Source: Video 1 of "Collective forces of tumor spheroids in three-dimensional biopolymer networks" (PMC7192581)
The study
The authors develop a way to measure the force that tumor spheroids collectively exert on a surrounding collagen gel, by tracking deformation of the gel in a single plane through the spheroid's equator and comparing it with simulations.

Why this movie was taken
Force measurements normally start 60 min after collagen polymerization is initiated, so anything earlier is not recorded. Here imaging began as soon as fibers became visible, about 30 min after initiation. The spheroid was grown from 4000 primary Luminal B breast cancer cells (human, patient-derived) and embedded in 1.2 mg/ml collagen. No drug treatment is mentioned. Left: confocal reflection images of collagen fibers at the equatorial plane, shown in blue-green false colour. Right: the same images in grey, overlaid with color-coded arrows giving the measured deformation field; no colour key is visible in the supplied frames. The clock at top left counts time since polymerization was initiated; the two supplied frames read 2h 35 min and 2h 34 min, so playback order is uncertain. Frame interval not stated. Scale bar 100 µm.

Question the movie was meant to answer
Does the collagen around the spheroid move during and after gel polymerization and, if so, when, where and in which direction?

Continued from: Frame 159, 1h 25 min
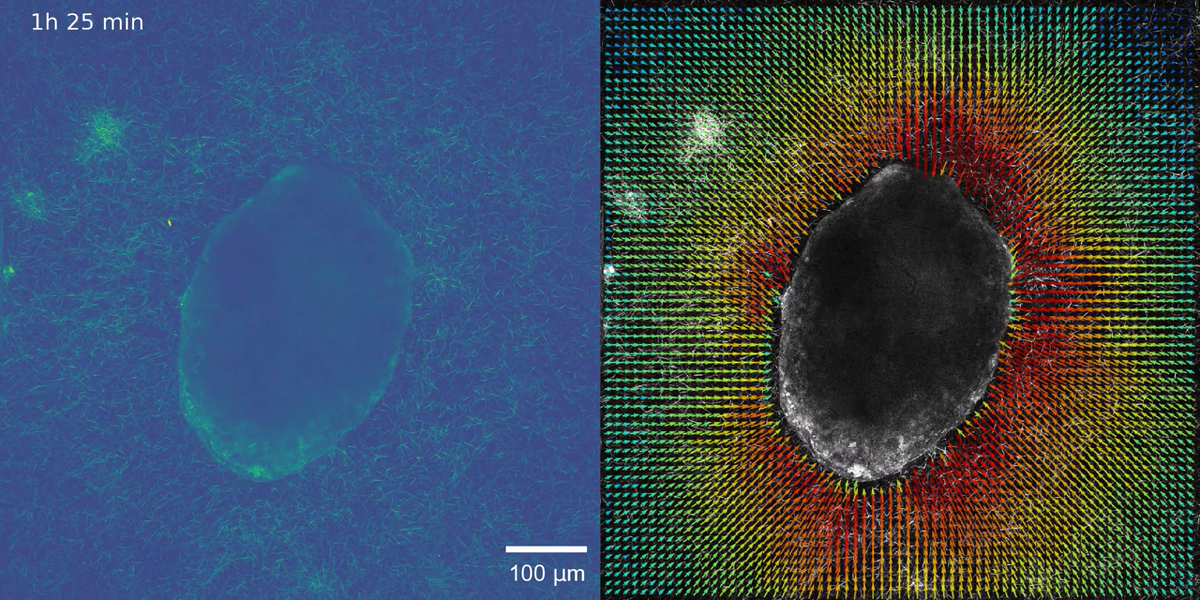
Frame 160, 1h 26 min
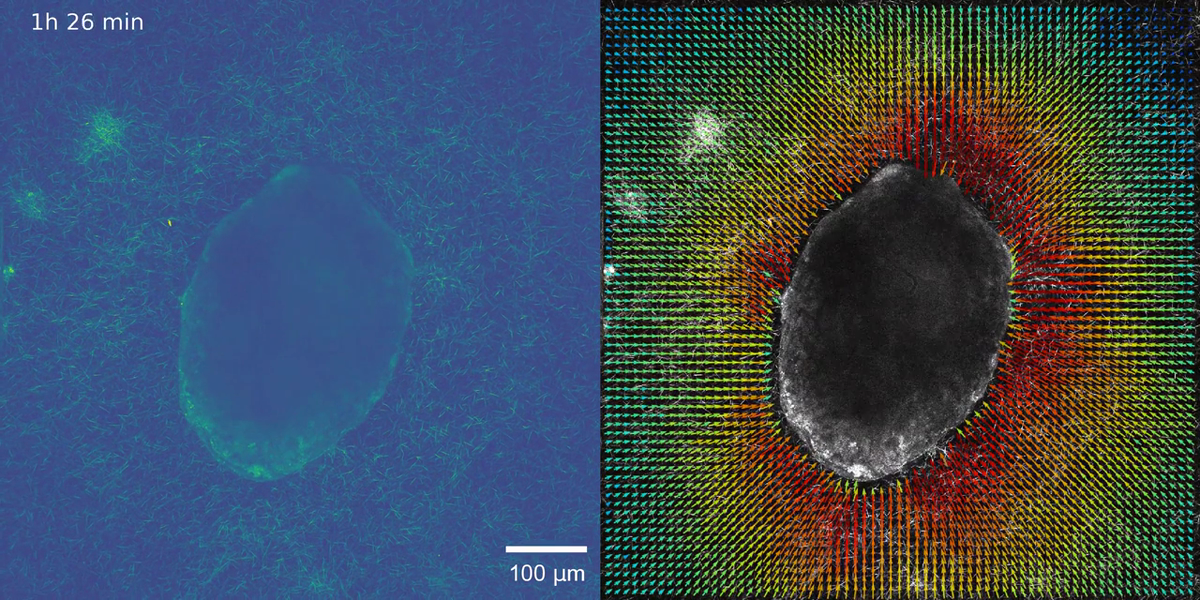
The spheroid holds its grip on the collagen and draws it in only slightly further this minute. Inward displacement edges up within the existing band along the right and lower right flanks, with no new site and no visible recoil. Surface cells are probably sustaining actomyosin tension on fibers they already hold, because a release would be expected to let an elastic network spring back at least partly.

The branching fiber cluster at the middle of the right flank keeps its position and form. Short fibers also still touch the lower right margin, plausible links between cells and gel, although adhesions are not labelled. A dark, fiber-poor rim borders both the weakly displaced upper left shoulder and the strongly displaced upper right one, so a visible gap does not by itself mean poor attachment. The spheroid's outline does not visibly change within this minute.

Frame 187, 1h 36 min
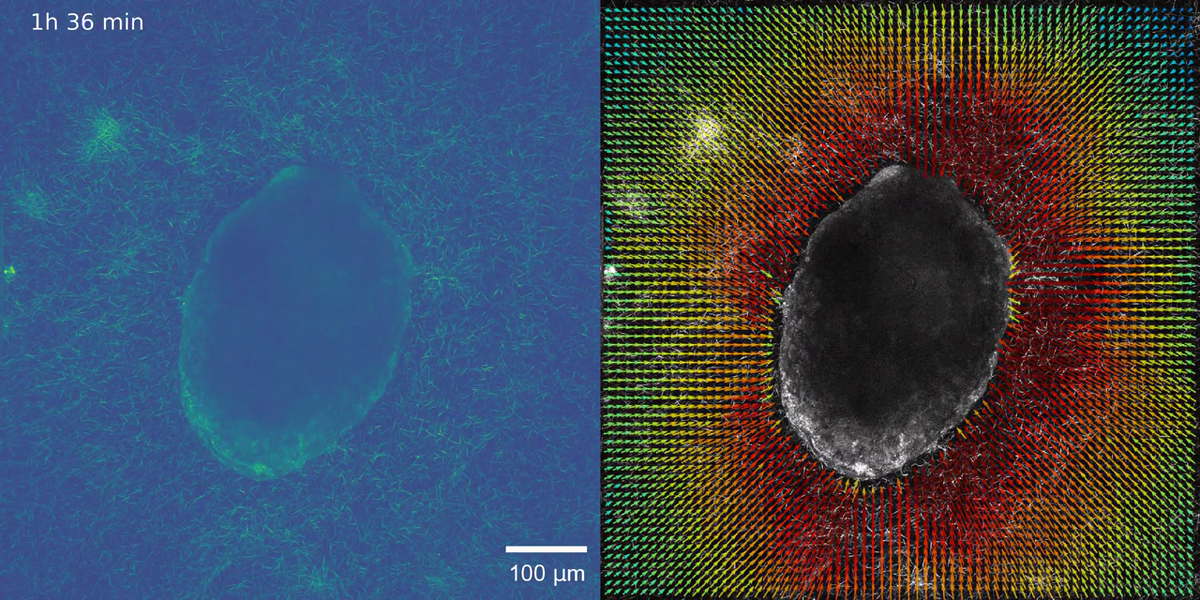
The spheroid keeps contracting the collagen, and its whole upper side gains most. Over these ten minutes collagen near the upper margin and both upper shoulders moves a further 2-3 µm inward, against 1-2 µm elsewhere. The lagging upper left shoulder thus joins the band above to the left-flank patch, although the collagen above and beside the upper right shoulder advances at least as fast; the arrow colors are close to saturation there and hide that gain. Displacement also rises around the large aster, nearly 200 µm from the surface, so the network is carrying the pull well beyond the cells in contact with it. Surface cells along the upper side have probably secured or tightened their grip, though neighboring cells pulling through shared fibers could also drag a sector in. The left and lower left flanks and the far upper right now lag.

The spheroid shrinks by about another 1% in length, so its margin continues to follow the collagen inward. The slightly brighter mesh probably reflects rescaled contrast after a bright speck disappears, rather than renewed collagen assembly.

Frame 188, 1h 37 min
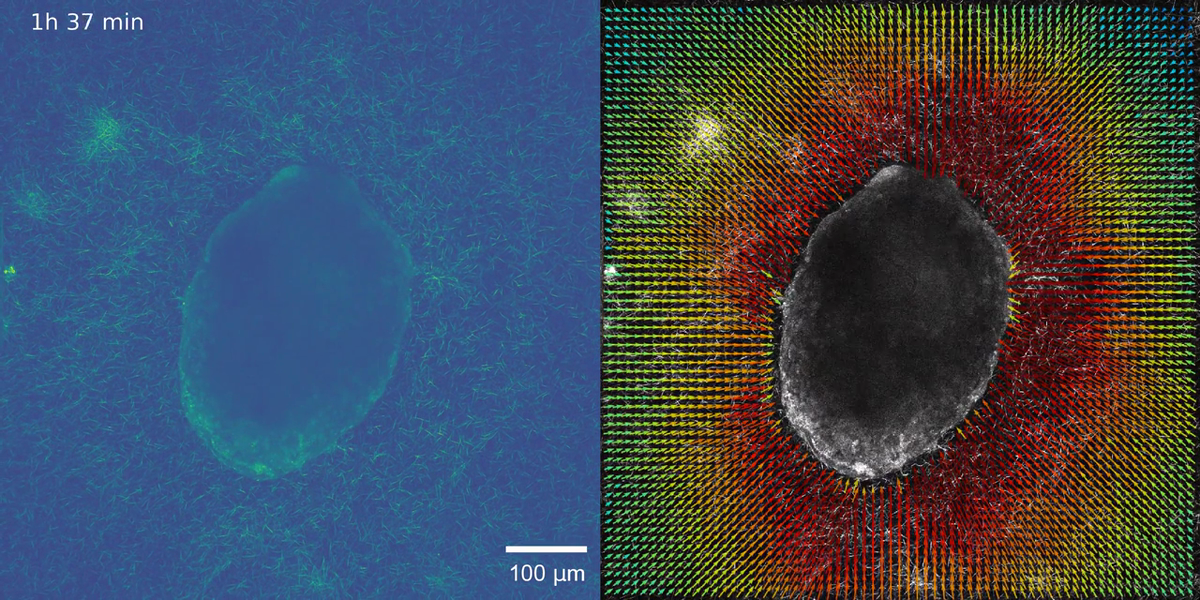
The spheroid sustains its pull, and the collagen creeps inward only slightly over this minute. Inward displacement edges up mainly around the upper left shoulder and left flank, with no new site, pause or recoil, so the slow catch-up of this side continues.

The middle of the left flank remains a weak sector between two more strongly displaced patches. Collagen there still moves toward the spheroid, but its displacement rises less steeply near the surface than in those patches. Surface cells there are probably fewer, less firmly attached or less contractile, and neighbors may drag this collagen along through shared fibers; locally stiffer gel could look similar. A few bright fibers touch the margin just above this sector, plausible cell-gel links, although the short arrows beside them probably partly track the surface. The spheroid's outline is unchanged.

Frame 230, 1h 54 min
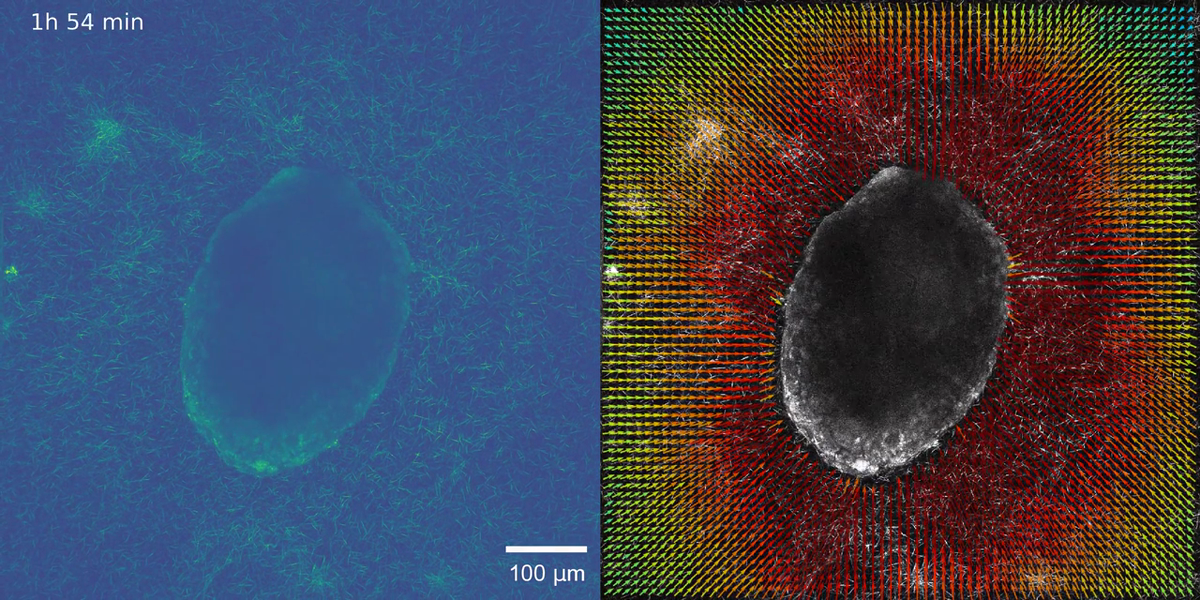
The spheroid keeps contracting the collagen and compacting with it, but the pace is slowing. From 1h 37 to 1h 54 min collagen near the surface moves in by about 2 µm, little more than 0.1 µm per minute, roughly half the rate of the first hour. Over the same time the aggregate loses about 1% in length and 2% of its cross-section, so its margin also retreats by about 2 µm, most clearly at the lower end. The short arrows along the lower and right margins lengthen inward too, which supports the view that they follow the surface and makes a focal shift less likely.

Collagen and margin now advance by similar amounts, as expected if fibers are attached to the surface and carried in with it. Actomyosin in surface cells is probably still pulling, but surface tension that rounds and tightens a spheroid can also draw a collagen gel inward before any invasion, as described for glioblastoma spheroids [PMC11069407].

Displacement grows most above and at the upper right shoulder and least along the left and lower left flanks, which lag further behind. The branching fiber cluster beside the right flank persists, and no invading strands appear.

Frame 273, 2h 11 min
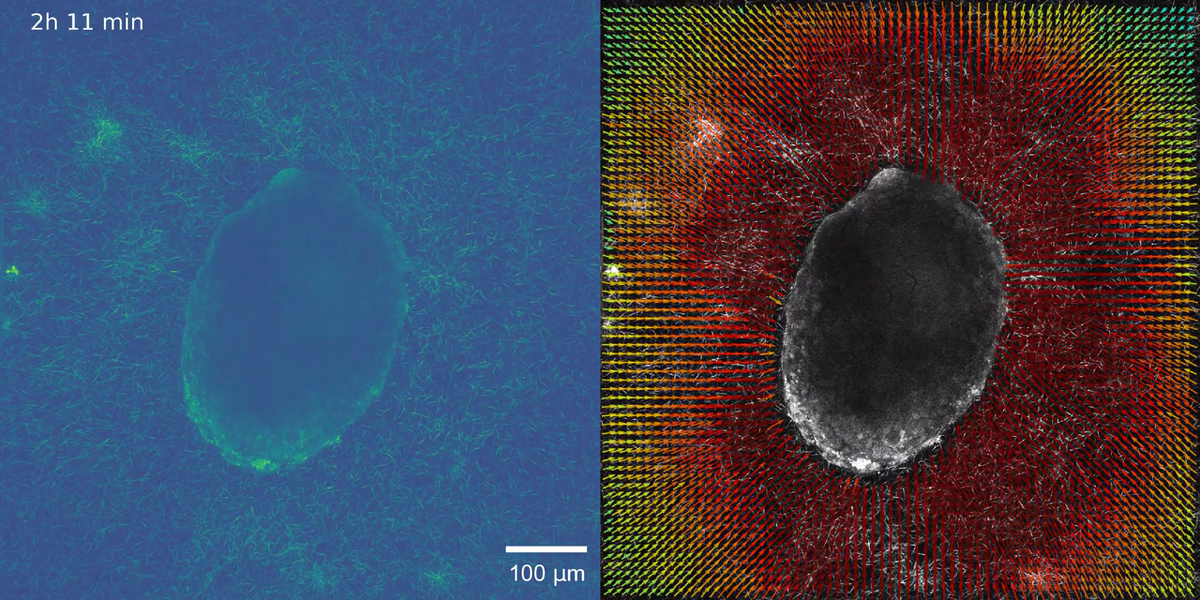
The spheroid keeps pulling in collagen and tightening itself, but more slowly: near the surface collagen gains less than 2 µm between 1h 54 and 2h 11 min, about half the pace of the first hour. The strongly displaced zone still spreads outward and now envelops the large aster. Gains are similar, about 2 µm, over the upper and lower sides and the right flank, and smallest along the left and lower left flanks. A bright speck roughly 200 µm beyond the left flank creeps about 1 µm inward, which supports long-range transmission of the pull independently of the arrows. The far upper right corner still lags.

The spheroid loses about another 1% in length, and its margin retreats as far as the nearby collagen advances. Surface and gel therefore continue inward together. This fits continued actomyosin tension in cells attached to the gel, still without visible invading strands.

A dense patch of fibers persists between the aster and the upper left shoulder, and fibers beside the shoulder point partly toward the spheroid, without a clear change in this interval. The aster may act as a node that gathers load. Slowing displacement does not imply falling force, because a gathered and strained network may stiffen.

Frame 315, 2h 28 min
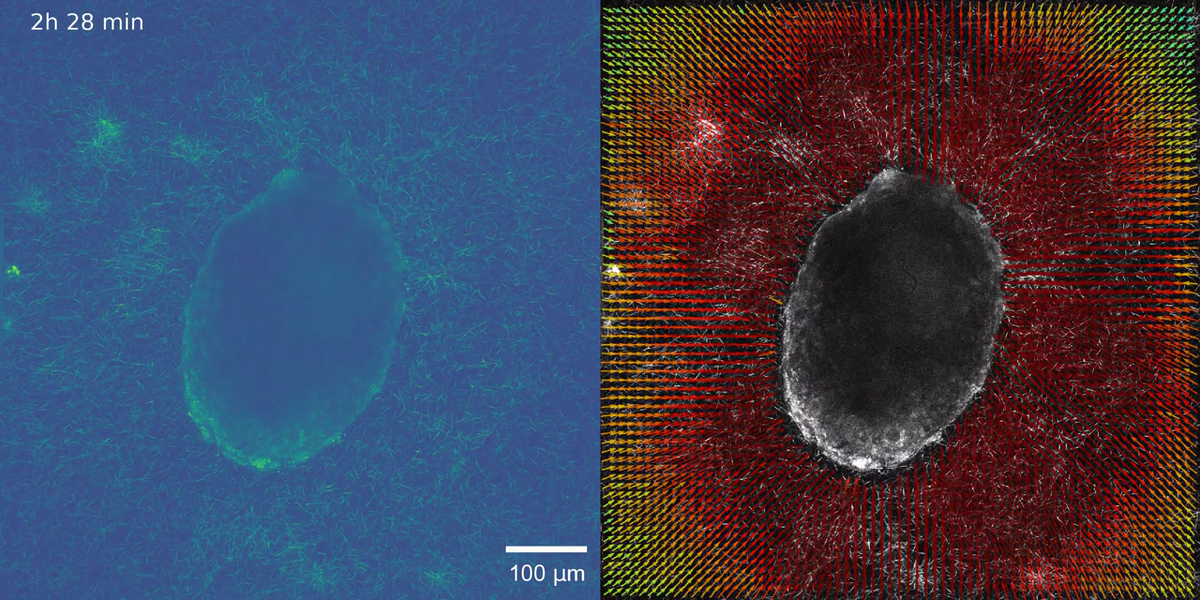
The spheroid keeps contracting its surroundings without recoil, but ever more slowly, and even the lagging far upper right is increasingly drawn in. From 2h 11 to 2h 28 min nearby collagen gains only a little over 1 µm, less than 0.1 µm per minute. Because this adds to earlier displacement, the strongly displaced zone still spreads outward and nearly reaches the field's edge beyond the right flank; the far upper right corner remains weakest, and the left and lower left flanks stay behind the rest near the surface. Since collagen this far out touches no spheroid cells, the connected network must be passing on the pull from the surface.

The spheroid loses about 1% in length, so its margin retreats by nearly 2 µm, at least as far as the nearby collagen moves. Late gel motion can therefore come largely from the surface carrying attached fibers inward as the aggregate tightens, rather than from cells still hauling fibers toward a fixed margin.

Beyond the upper right shoulder a streak of fibers runs outward from the margin and holds its order, while short fibers at the shoulder's edge become somewhat clearer. Tension is probably keeping such fibers taut; early cell protrusions could look similar at the edge, but no invading strand is evident.

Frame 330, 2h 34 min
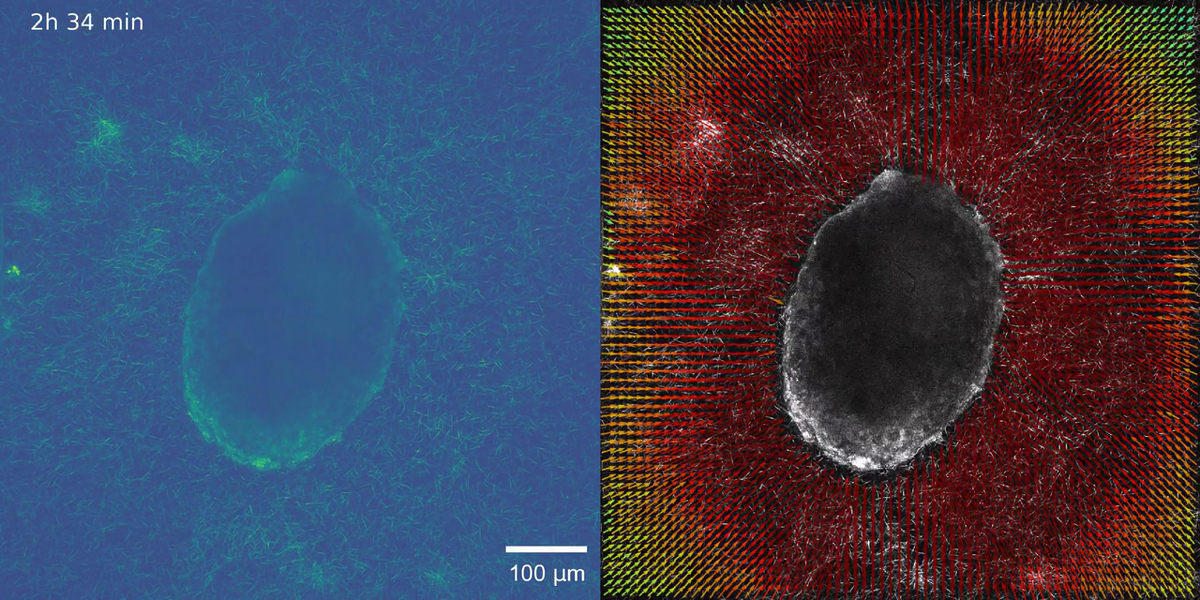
The spheroid is still adding to its pull on the collagen, but only barely: nearby fibers move in by about 0.3 µm over these six minutes, roughly a quarter of the early rate. Strong inward displacement edges outward on the left flank and toward the field's borders, with no new site or recoil, while the far upper right corner remains weakest. Surface cells are probably sustaining actomyosin tension on fibers they already hold, and the slowing could mean that the network now resists more strongly, that the cells have spent most of their shortening, or both.

The zone of strong displacement looks rounder than the elongated spheroid, although the field cuts it off. This fits the tractions of many surface cells merging into one collective load with distance, so local differences in attachment matter less far away.

The outline changes by too little to see in six minutes, and no invading strand appears. Collagen near the surface has moved about 15 µm on the left and lower left and about 20-22 µm above and to the upper right since the 30 min reference. The opening frame left unclear whether pulling continued; contraction is still adding displacement about two hours later, approaching but not reaching a standstill.

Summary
The spheroid's surface cells probably grip collagen through integrins and pull with actomyosin, while the fiber network carries their combined load outward. At 23 min the collagen was a sparse set of assembling fibers in which the spheroid turned by a little over 1°; the turn stopped by 30 min, as a connected mesh formed. By 36 min nearby collagen had moved 1-2 µm toward the spheroid from every side, most at the lower right, and the arrows surrounded the spheroid by 48 min. Fiber contrast leveled off at about 50 min, yet inward motion continued at the same 0.2 µm per minute. After about 1h 30 min it slowed progressively, to a quarter of that rate or less by 2h 34 min, without recoil. Nearby collagen moved about 15-22 µm in all. The spheroid began to shrink at about 40 min and lost about 13% of its cross-section; from about 1h 10 min its margin retreated almost as far as the collagen beside it advanced. No invading strands appeared.

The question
Yes: collagen moves toward the spheroid both during and after polymerization. The 36 and 37 min frames show the onset while fibers are still being added, 53 min shows inward motion on all sides with assembly visibly complete, 1h 4 min and 1h 11 min show it already present at the marked measurement start, and later frames show it continuing but slowing. A measurement that starts at 60 min omits about 6 µm of movement near the surface. Displacement is greatest near the spheroid and falls with distance; the far upper right corner moves least. The movie answers when, where and in which direction clearly for this spheroid after 30 min. Before then it answers only partly, because drift, rotation and one-sided aster motion are mixed. It does not prove cell traction, since no cell-free or contractility-inhibited gel is shown, nor does it measure force. In fibrosarcoma spheroids, blocking ROCK or myosin II cut such inward motion about tenfold [PMC4791242].

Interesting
First, the spheroid stopped turning just as the mesh connected, and inward motion became clear within minutes. Anchoring by the setting network may be what lets cells transmit force. The timing is clear, the link is a guess; slowing or speeding gelation, with and without integrin-blocking antibodies, would test it.

Second, gel motion came first and compaction followed within about ten minutes, after which surface and gel moved in together. Cells may take up slack and then haul the gel in as the aggregate tightens; surface tension can also draw collagen inward, as described for glioblastoma spheroids [PMC11069407]. The order is fairly certain, although a focal shift could affect size; 3D imaging of spheroids in adhesive and non-adhesive gels, with and without myosin inhibition, would separate the two.

Third, the pull was uneven and its pattern changed: the lower right led at first, the upper right and upper side later, and the left side ended about a third lower. Fiber order does not explain this simply, because fibers beyond the left flank already pointed toward the spheroid at 30 min, while those above ran along its margin and lost that order as they were drawn in. Local adhesion, contractility or gel stiffness may differ; imaging integrins and phosphorylated myosin alongside local stiffness would test this.

